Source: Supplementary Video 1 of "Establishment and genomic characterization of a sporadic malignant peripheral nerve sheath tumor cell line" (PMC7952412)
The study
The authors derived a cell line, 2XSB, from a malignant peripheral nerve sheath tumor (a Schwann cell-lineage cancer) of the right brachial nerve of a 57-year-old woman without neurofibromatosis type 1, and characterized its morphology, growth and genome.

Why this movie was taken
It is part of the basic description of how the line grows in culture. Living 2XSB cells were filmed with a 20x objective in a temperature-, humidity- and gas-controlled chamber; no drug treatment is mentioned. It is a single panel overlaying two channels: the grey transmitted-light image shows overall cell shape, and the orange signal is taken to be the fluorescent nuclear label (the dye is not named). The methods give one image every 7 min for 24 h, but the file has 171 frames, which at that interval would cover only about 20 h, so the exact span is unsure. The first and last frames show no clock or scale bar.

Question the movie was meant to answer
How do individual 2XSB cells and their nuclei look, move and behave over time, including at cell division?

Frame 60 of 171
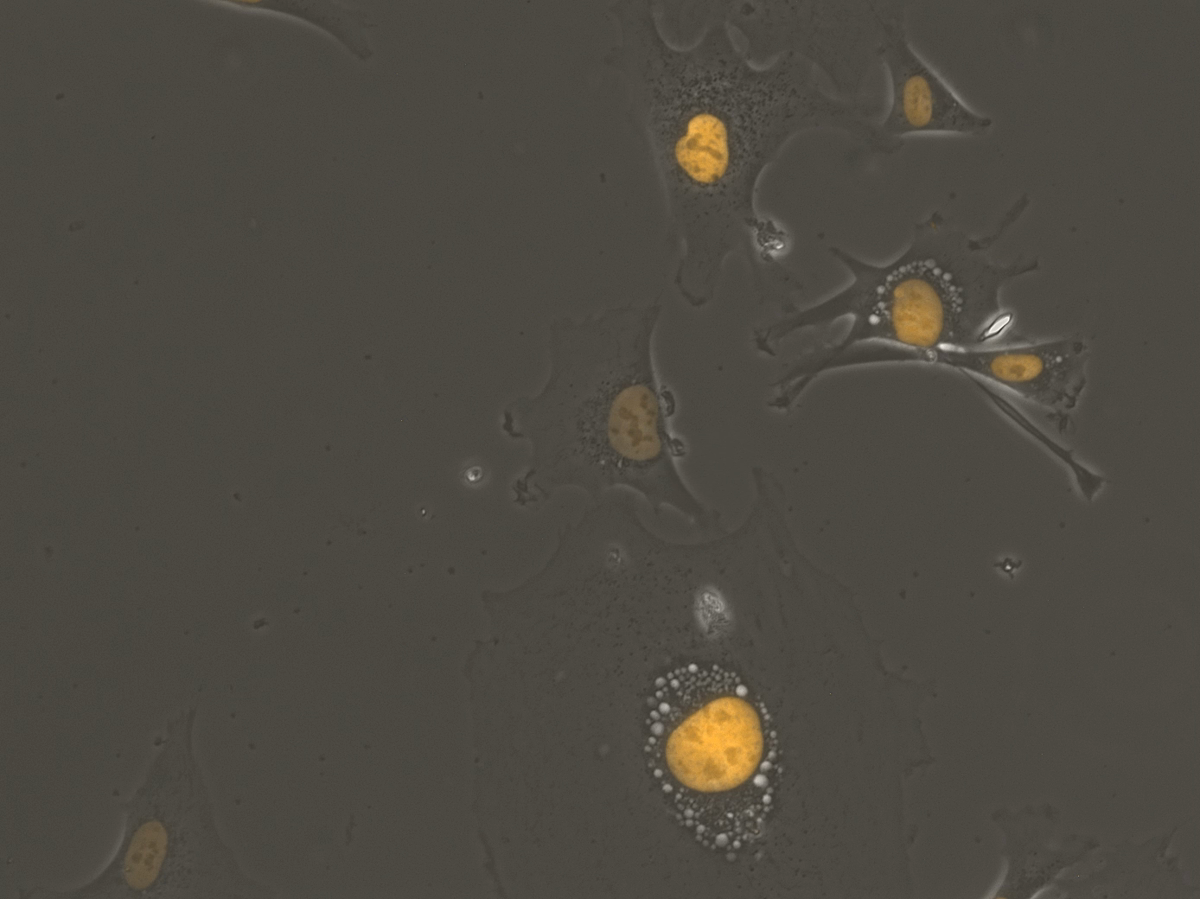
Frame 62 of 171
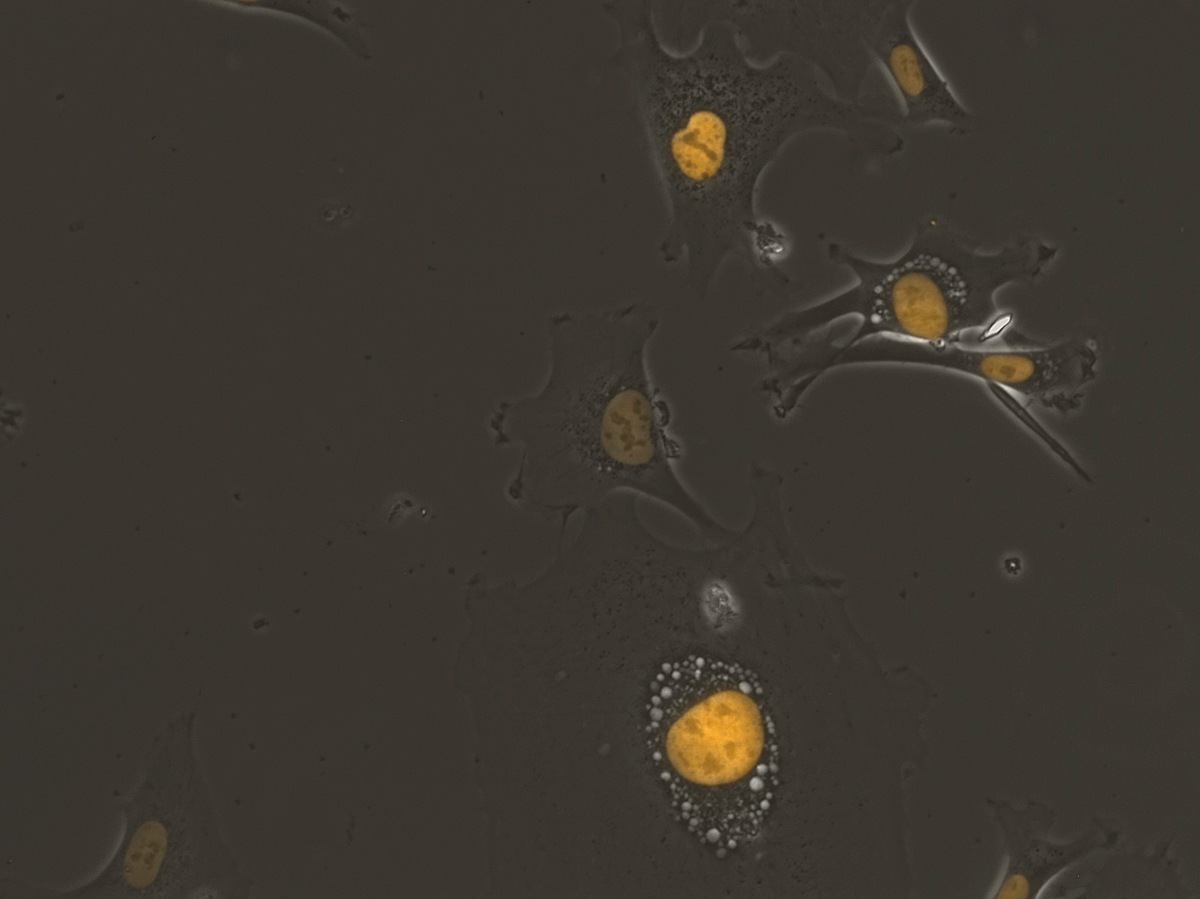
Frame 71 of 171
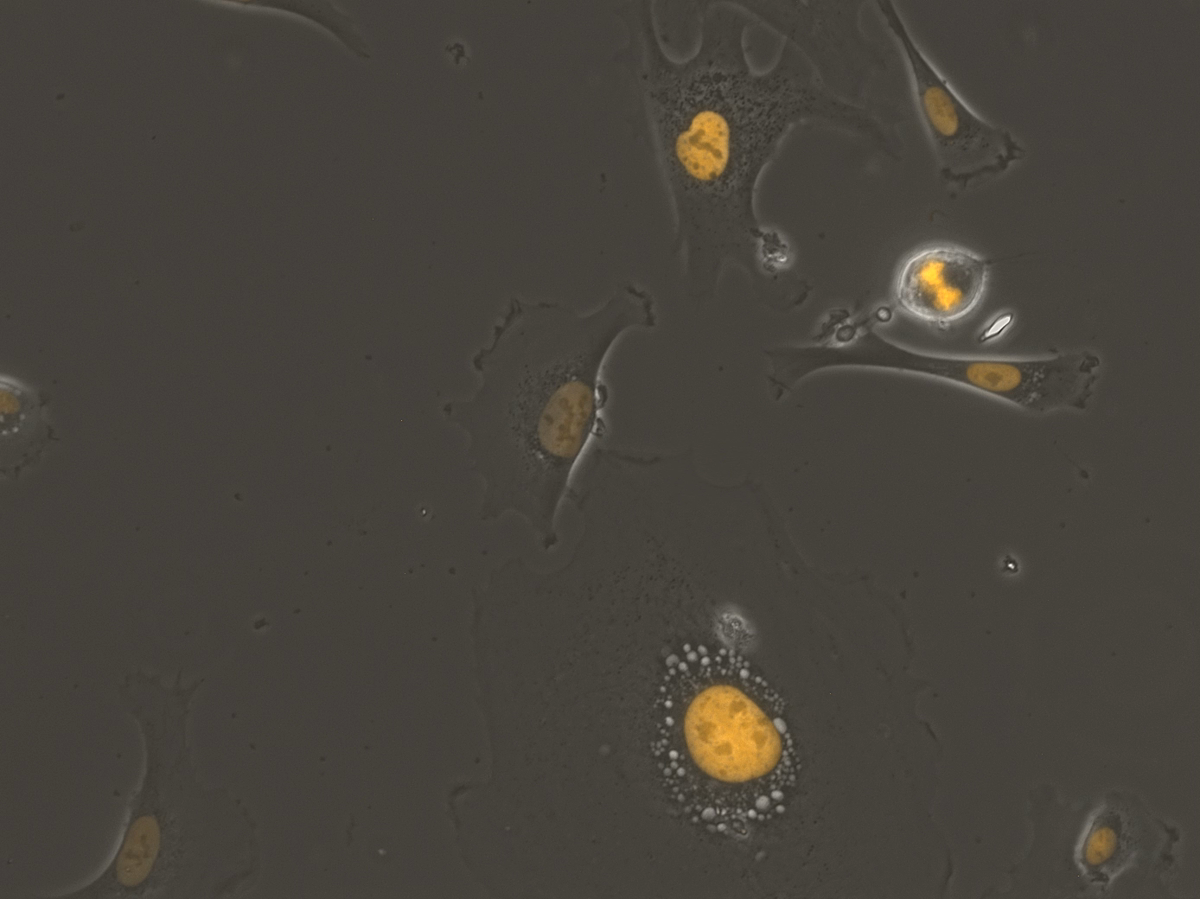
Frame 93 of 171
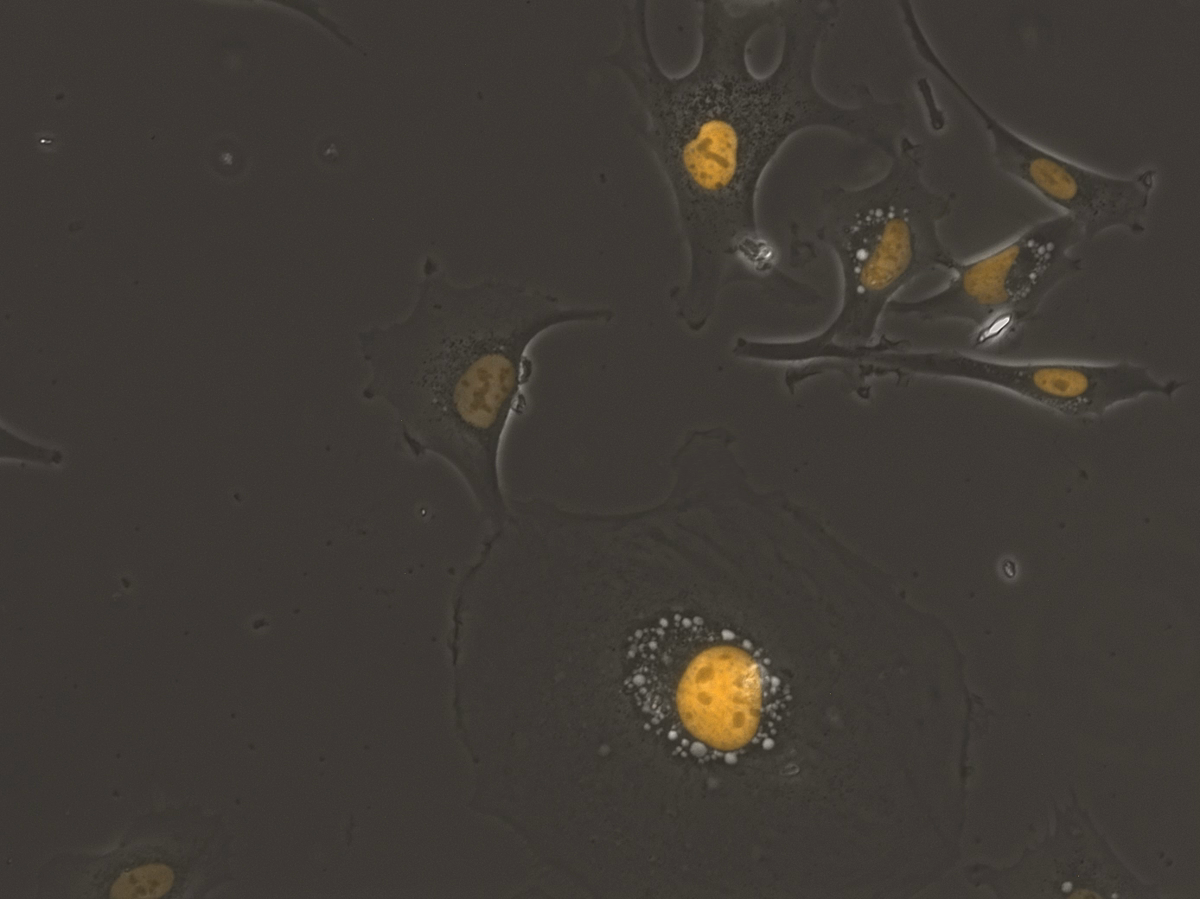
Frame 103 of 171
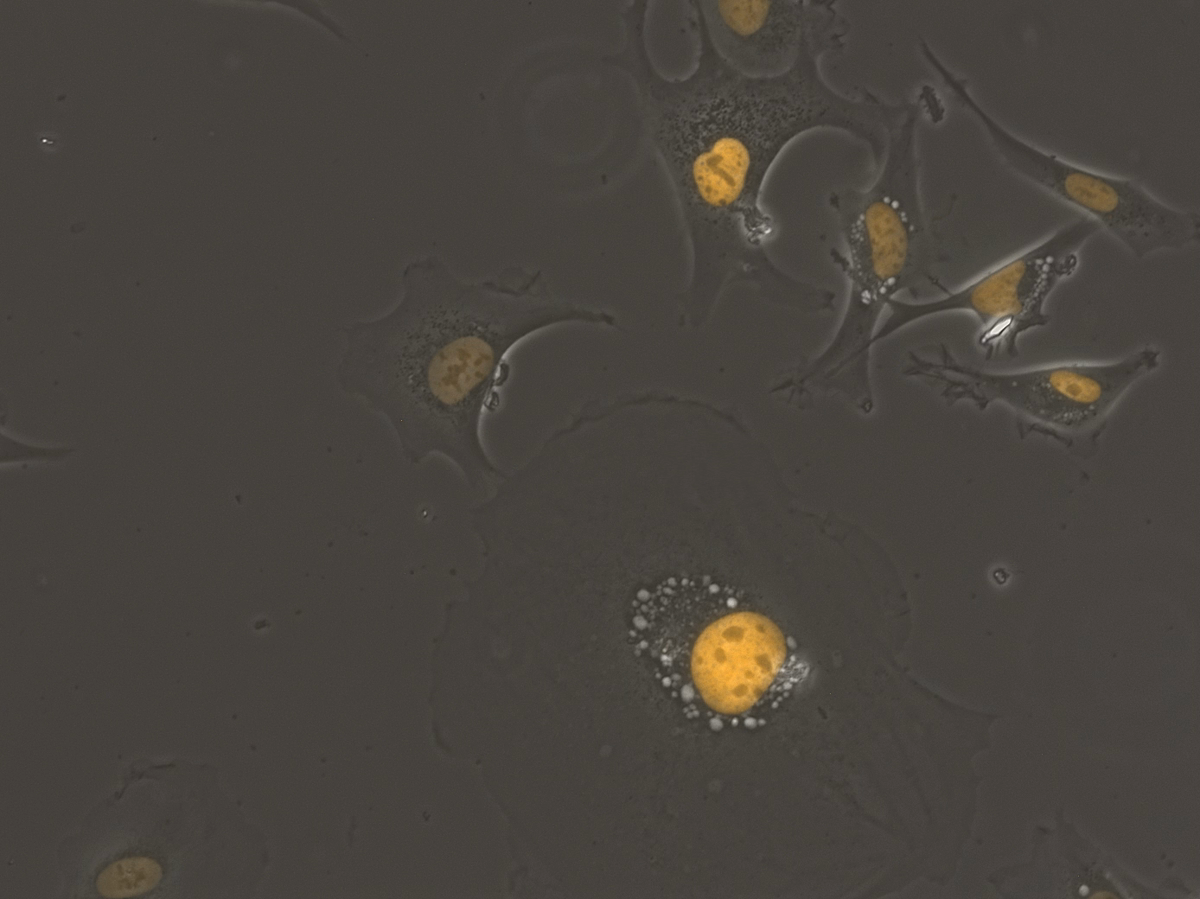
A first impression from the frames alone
The giant cell appears to capture a textured body, bring it to the nucleus and compact it. Seen: a granular, phase-bright body appears over the giant's lamella around frames 49-54. It moves with the cell body, then closes on the vesicle ring (about frames 64-78). It next tracks around the nuclear edge (93-122), becomes smaller and brighter (127-137), and overlaps the nucleus by about 141. The earlier notes do not mention it. Inference: the cell may have taken up debris or a cell fragment and moved it inward to a perinuclear, possibly lysosomal, compartment. Established: Schwann cells can phagocytose myelin and debris, so a transformed Schwann-lineage cell may keep that ability. The body could instead be riding on the dorsal surface, or be an organelle aggregate made by the cell.

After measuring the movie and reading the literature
Floating debris sticks to a giant tumour cell
One clump of drifting debris landed on a giant nerve-sheath tumour cell, moved to its nucleus, away, and back over it, but the movie cannot show whether the cell swallowed it.

The movie follows living tumour cells of Schwann lineage, including one very large cell whose single big nucleus is ringed by bright vesicles. The first reader saw a granular body reach this cell, move to its nucleus and become compact, and suggested uptake. The deciding test, whether the body is inside or outside the membrane, cannot be run: there is no depth information, membrane label or acidity label.

The body is real and comes from the medium. It is absent at frame 48, blurred over the lamella at 49, and at 50 lies about 144 px away beside the vesicles, against a later median step of 4.5 px. Another floating clump seems to drift the same way. From frame 50 one continuous object is followed; identity between 49 and 50 is likely, not proved.

Its path is less simple than reported. Distance to the nuclear centre falls from 137 px at frame 60 to 39 px at 92, where the body already overlaps the nucleus. It rises to 80 px at frame 116, outside the vesicle ring, then falls to 25 px by 140. The nucleus meanwhile makes about one and a half turns. The body circles in the same direction but at different rates, so it is not locked to nucleus or vesicles.

Compaction is partly supported. From frame 124 to 130 the body narrows from about 30 x 34 to 24 x 37 px and becomes sharper and brighter. Brightness falls back by frame 161, as the vesicles also dim. A flattish clump tilting on the nuclear dome, with a focus change, could look like this. So could enclosure, and the body does not leave again before the movie ends.

Comparisons are mixed. In Video 3 one round body lies over a nucleus, is 111 px away at frame 80, and is over it again later. In Video 2 clumps cling to three small cells. Uptake is shown in neither. Against a general inward flow, a second clump landing on the same giant holds 98-103 px from its nucleus over frames 154-170, so one of two landings was carried inward.

The source paper's passages, Figures 2 and 5, and supplement do not address debris capture. Known work covers rearward transport of surface-bound objects, Schwann-cell engulfment of necrotic bodies and non-professional phagocytosis. I judge continued surface attachment about 65% likely and late engulfment 25-30%. Either would be one more example of known behaviour.

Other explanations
1. Phagocytic uptake toward a perinuclear compartment, most plausibly late, at 126-131: about 25-30%. For: narrowing to a smooth bright outline in about 4 frames, then no exit in 40 frames; Schwann cells engulf necrotic bodies and non-professional phagocytosis is general. Against: no visible cup or ruffle; brightness reverses; the body left the perinuclear zone once.
2. Organelle aggregate made by the cell: under 3%. Absent at 48, blurred at 49, jump of about 144 px.
3. Several unrelated particles: under 5% from frame 50; about 20% that the frame-49 object is another floater.
4. Body under the cell: under 5%; it arrived by drifting over an already spread lamella.
5. Focus or overlay artefact for the whole event: rejected; may explain part of 'brighter'.

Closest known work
Nearest: PMC5299216 (opened): beads bound to the fibroblast lamellipodium move toward the nucleus on actin flow. Same: surface-bound object moves centrally. Differs: 1 um coated beads, 3T3 cells, mechanism tested with inhibitors.
PMC2518865 (opened): HPV-16 particles carried outside the membrane to the cell body by actin flow. Differs: 55 nm virus on protrusions.
PMC7642263 (opened): Schwann cells bind, engulf and acidify necrotic bodies. Same: lineage and debris. Differs: uptake proven by confocal and pHrodo; non-tumour cells.
PMC6695441 (opened): non-professional phagocytosis as a general trait, with cancer cases cited. Differs: labelled targets.
Searches for MPNST and giant-cancer-cell uptake showed no closer abstract. Left as new: only a single example in a giant MPNST cell.

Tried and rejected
Thresholded bright area as size: contaminated by vesicles and noise (360-800 px). Automatic ellipse: merges with vesicles at 76-109 and breaks up at low contrast; eye outlines used. Automatic tracking of a clump on the upper neighbour: tracker appears to have wandered off target, values not used. Fixed-window brightness of the crystal as a focus control: varied 11-70, not usable; vesicle-ring brightness used instead. An earlier draft called the circling largely shared rotation from totals over frames 76-125; shorter windows disagree, so this is withdrawn to 'same direction, not locked'. The body track was seeded by hand and refined automatically, so it is not blind. No scale bar, so no micrometre speeds. Searches on surface transport over the nucleus and on nuclear rotation gave no closer paper.

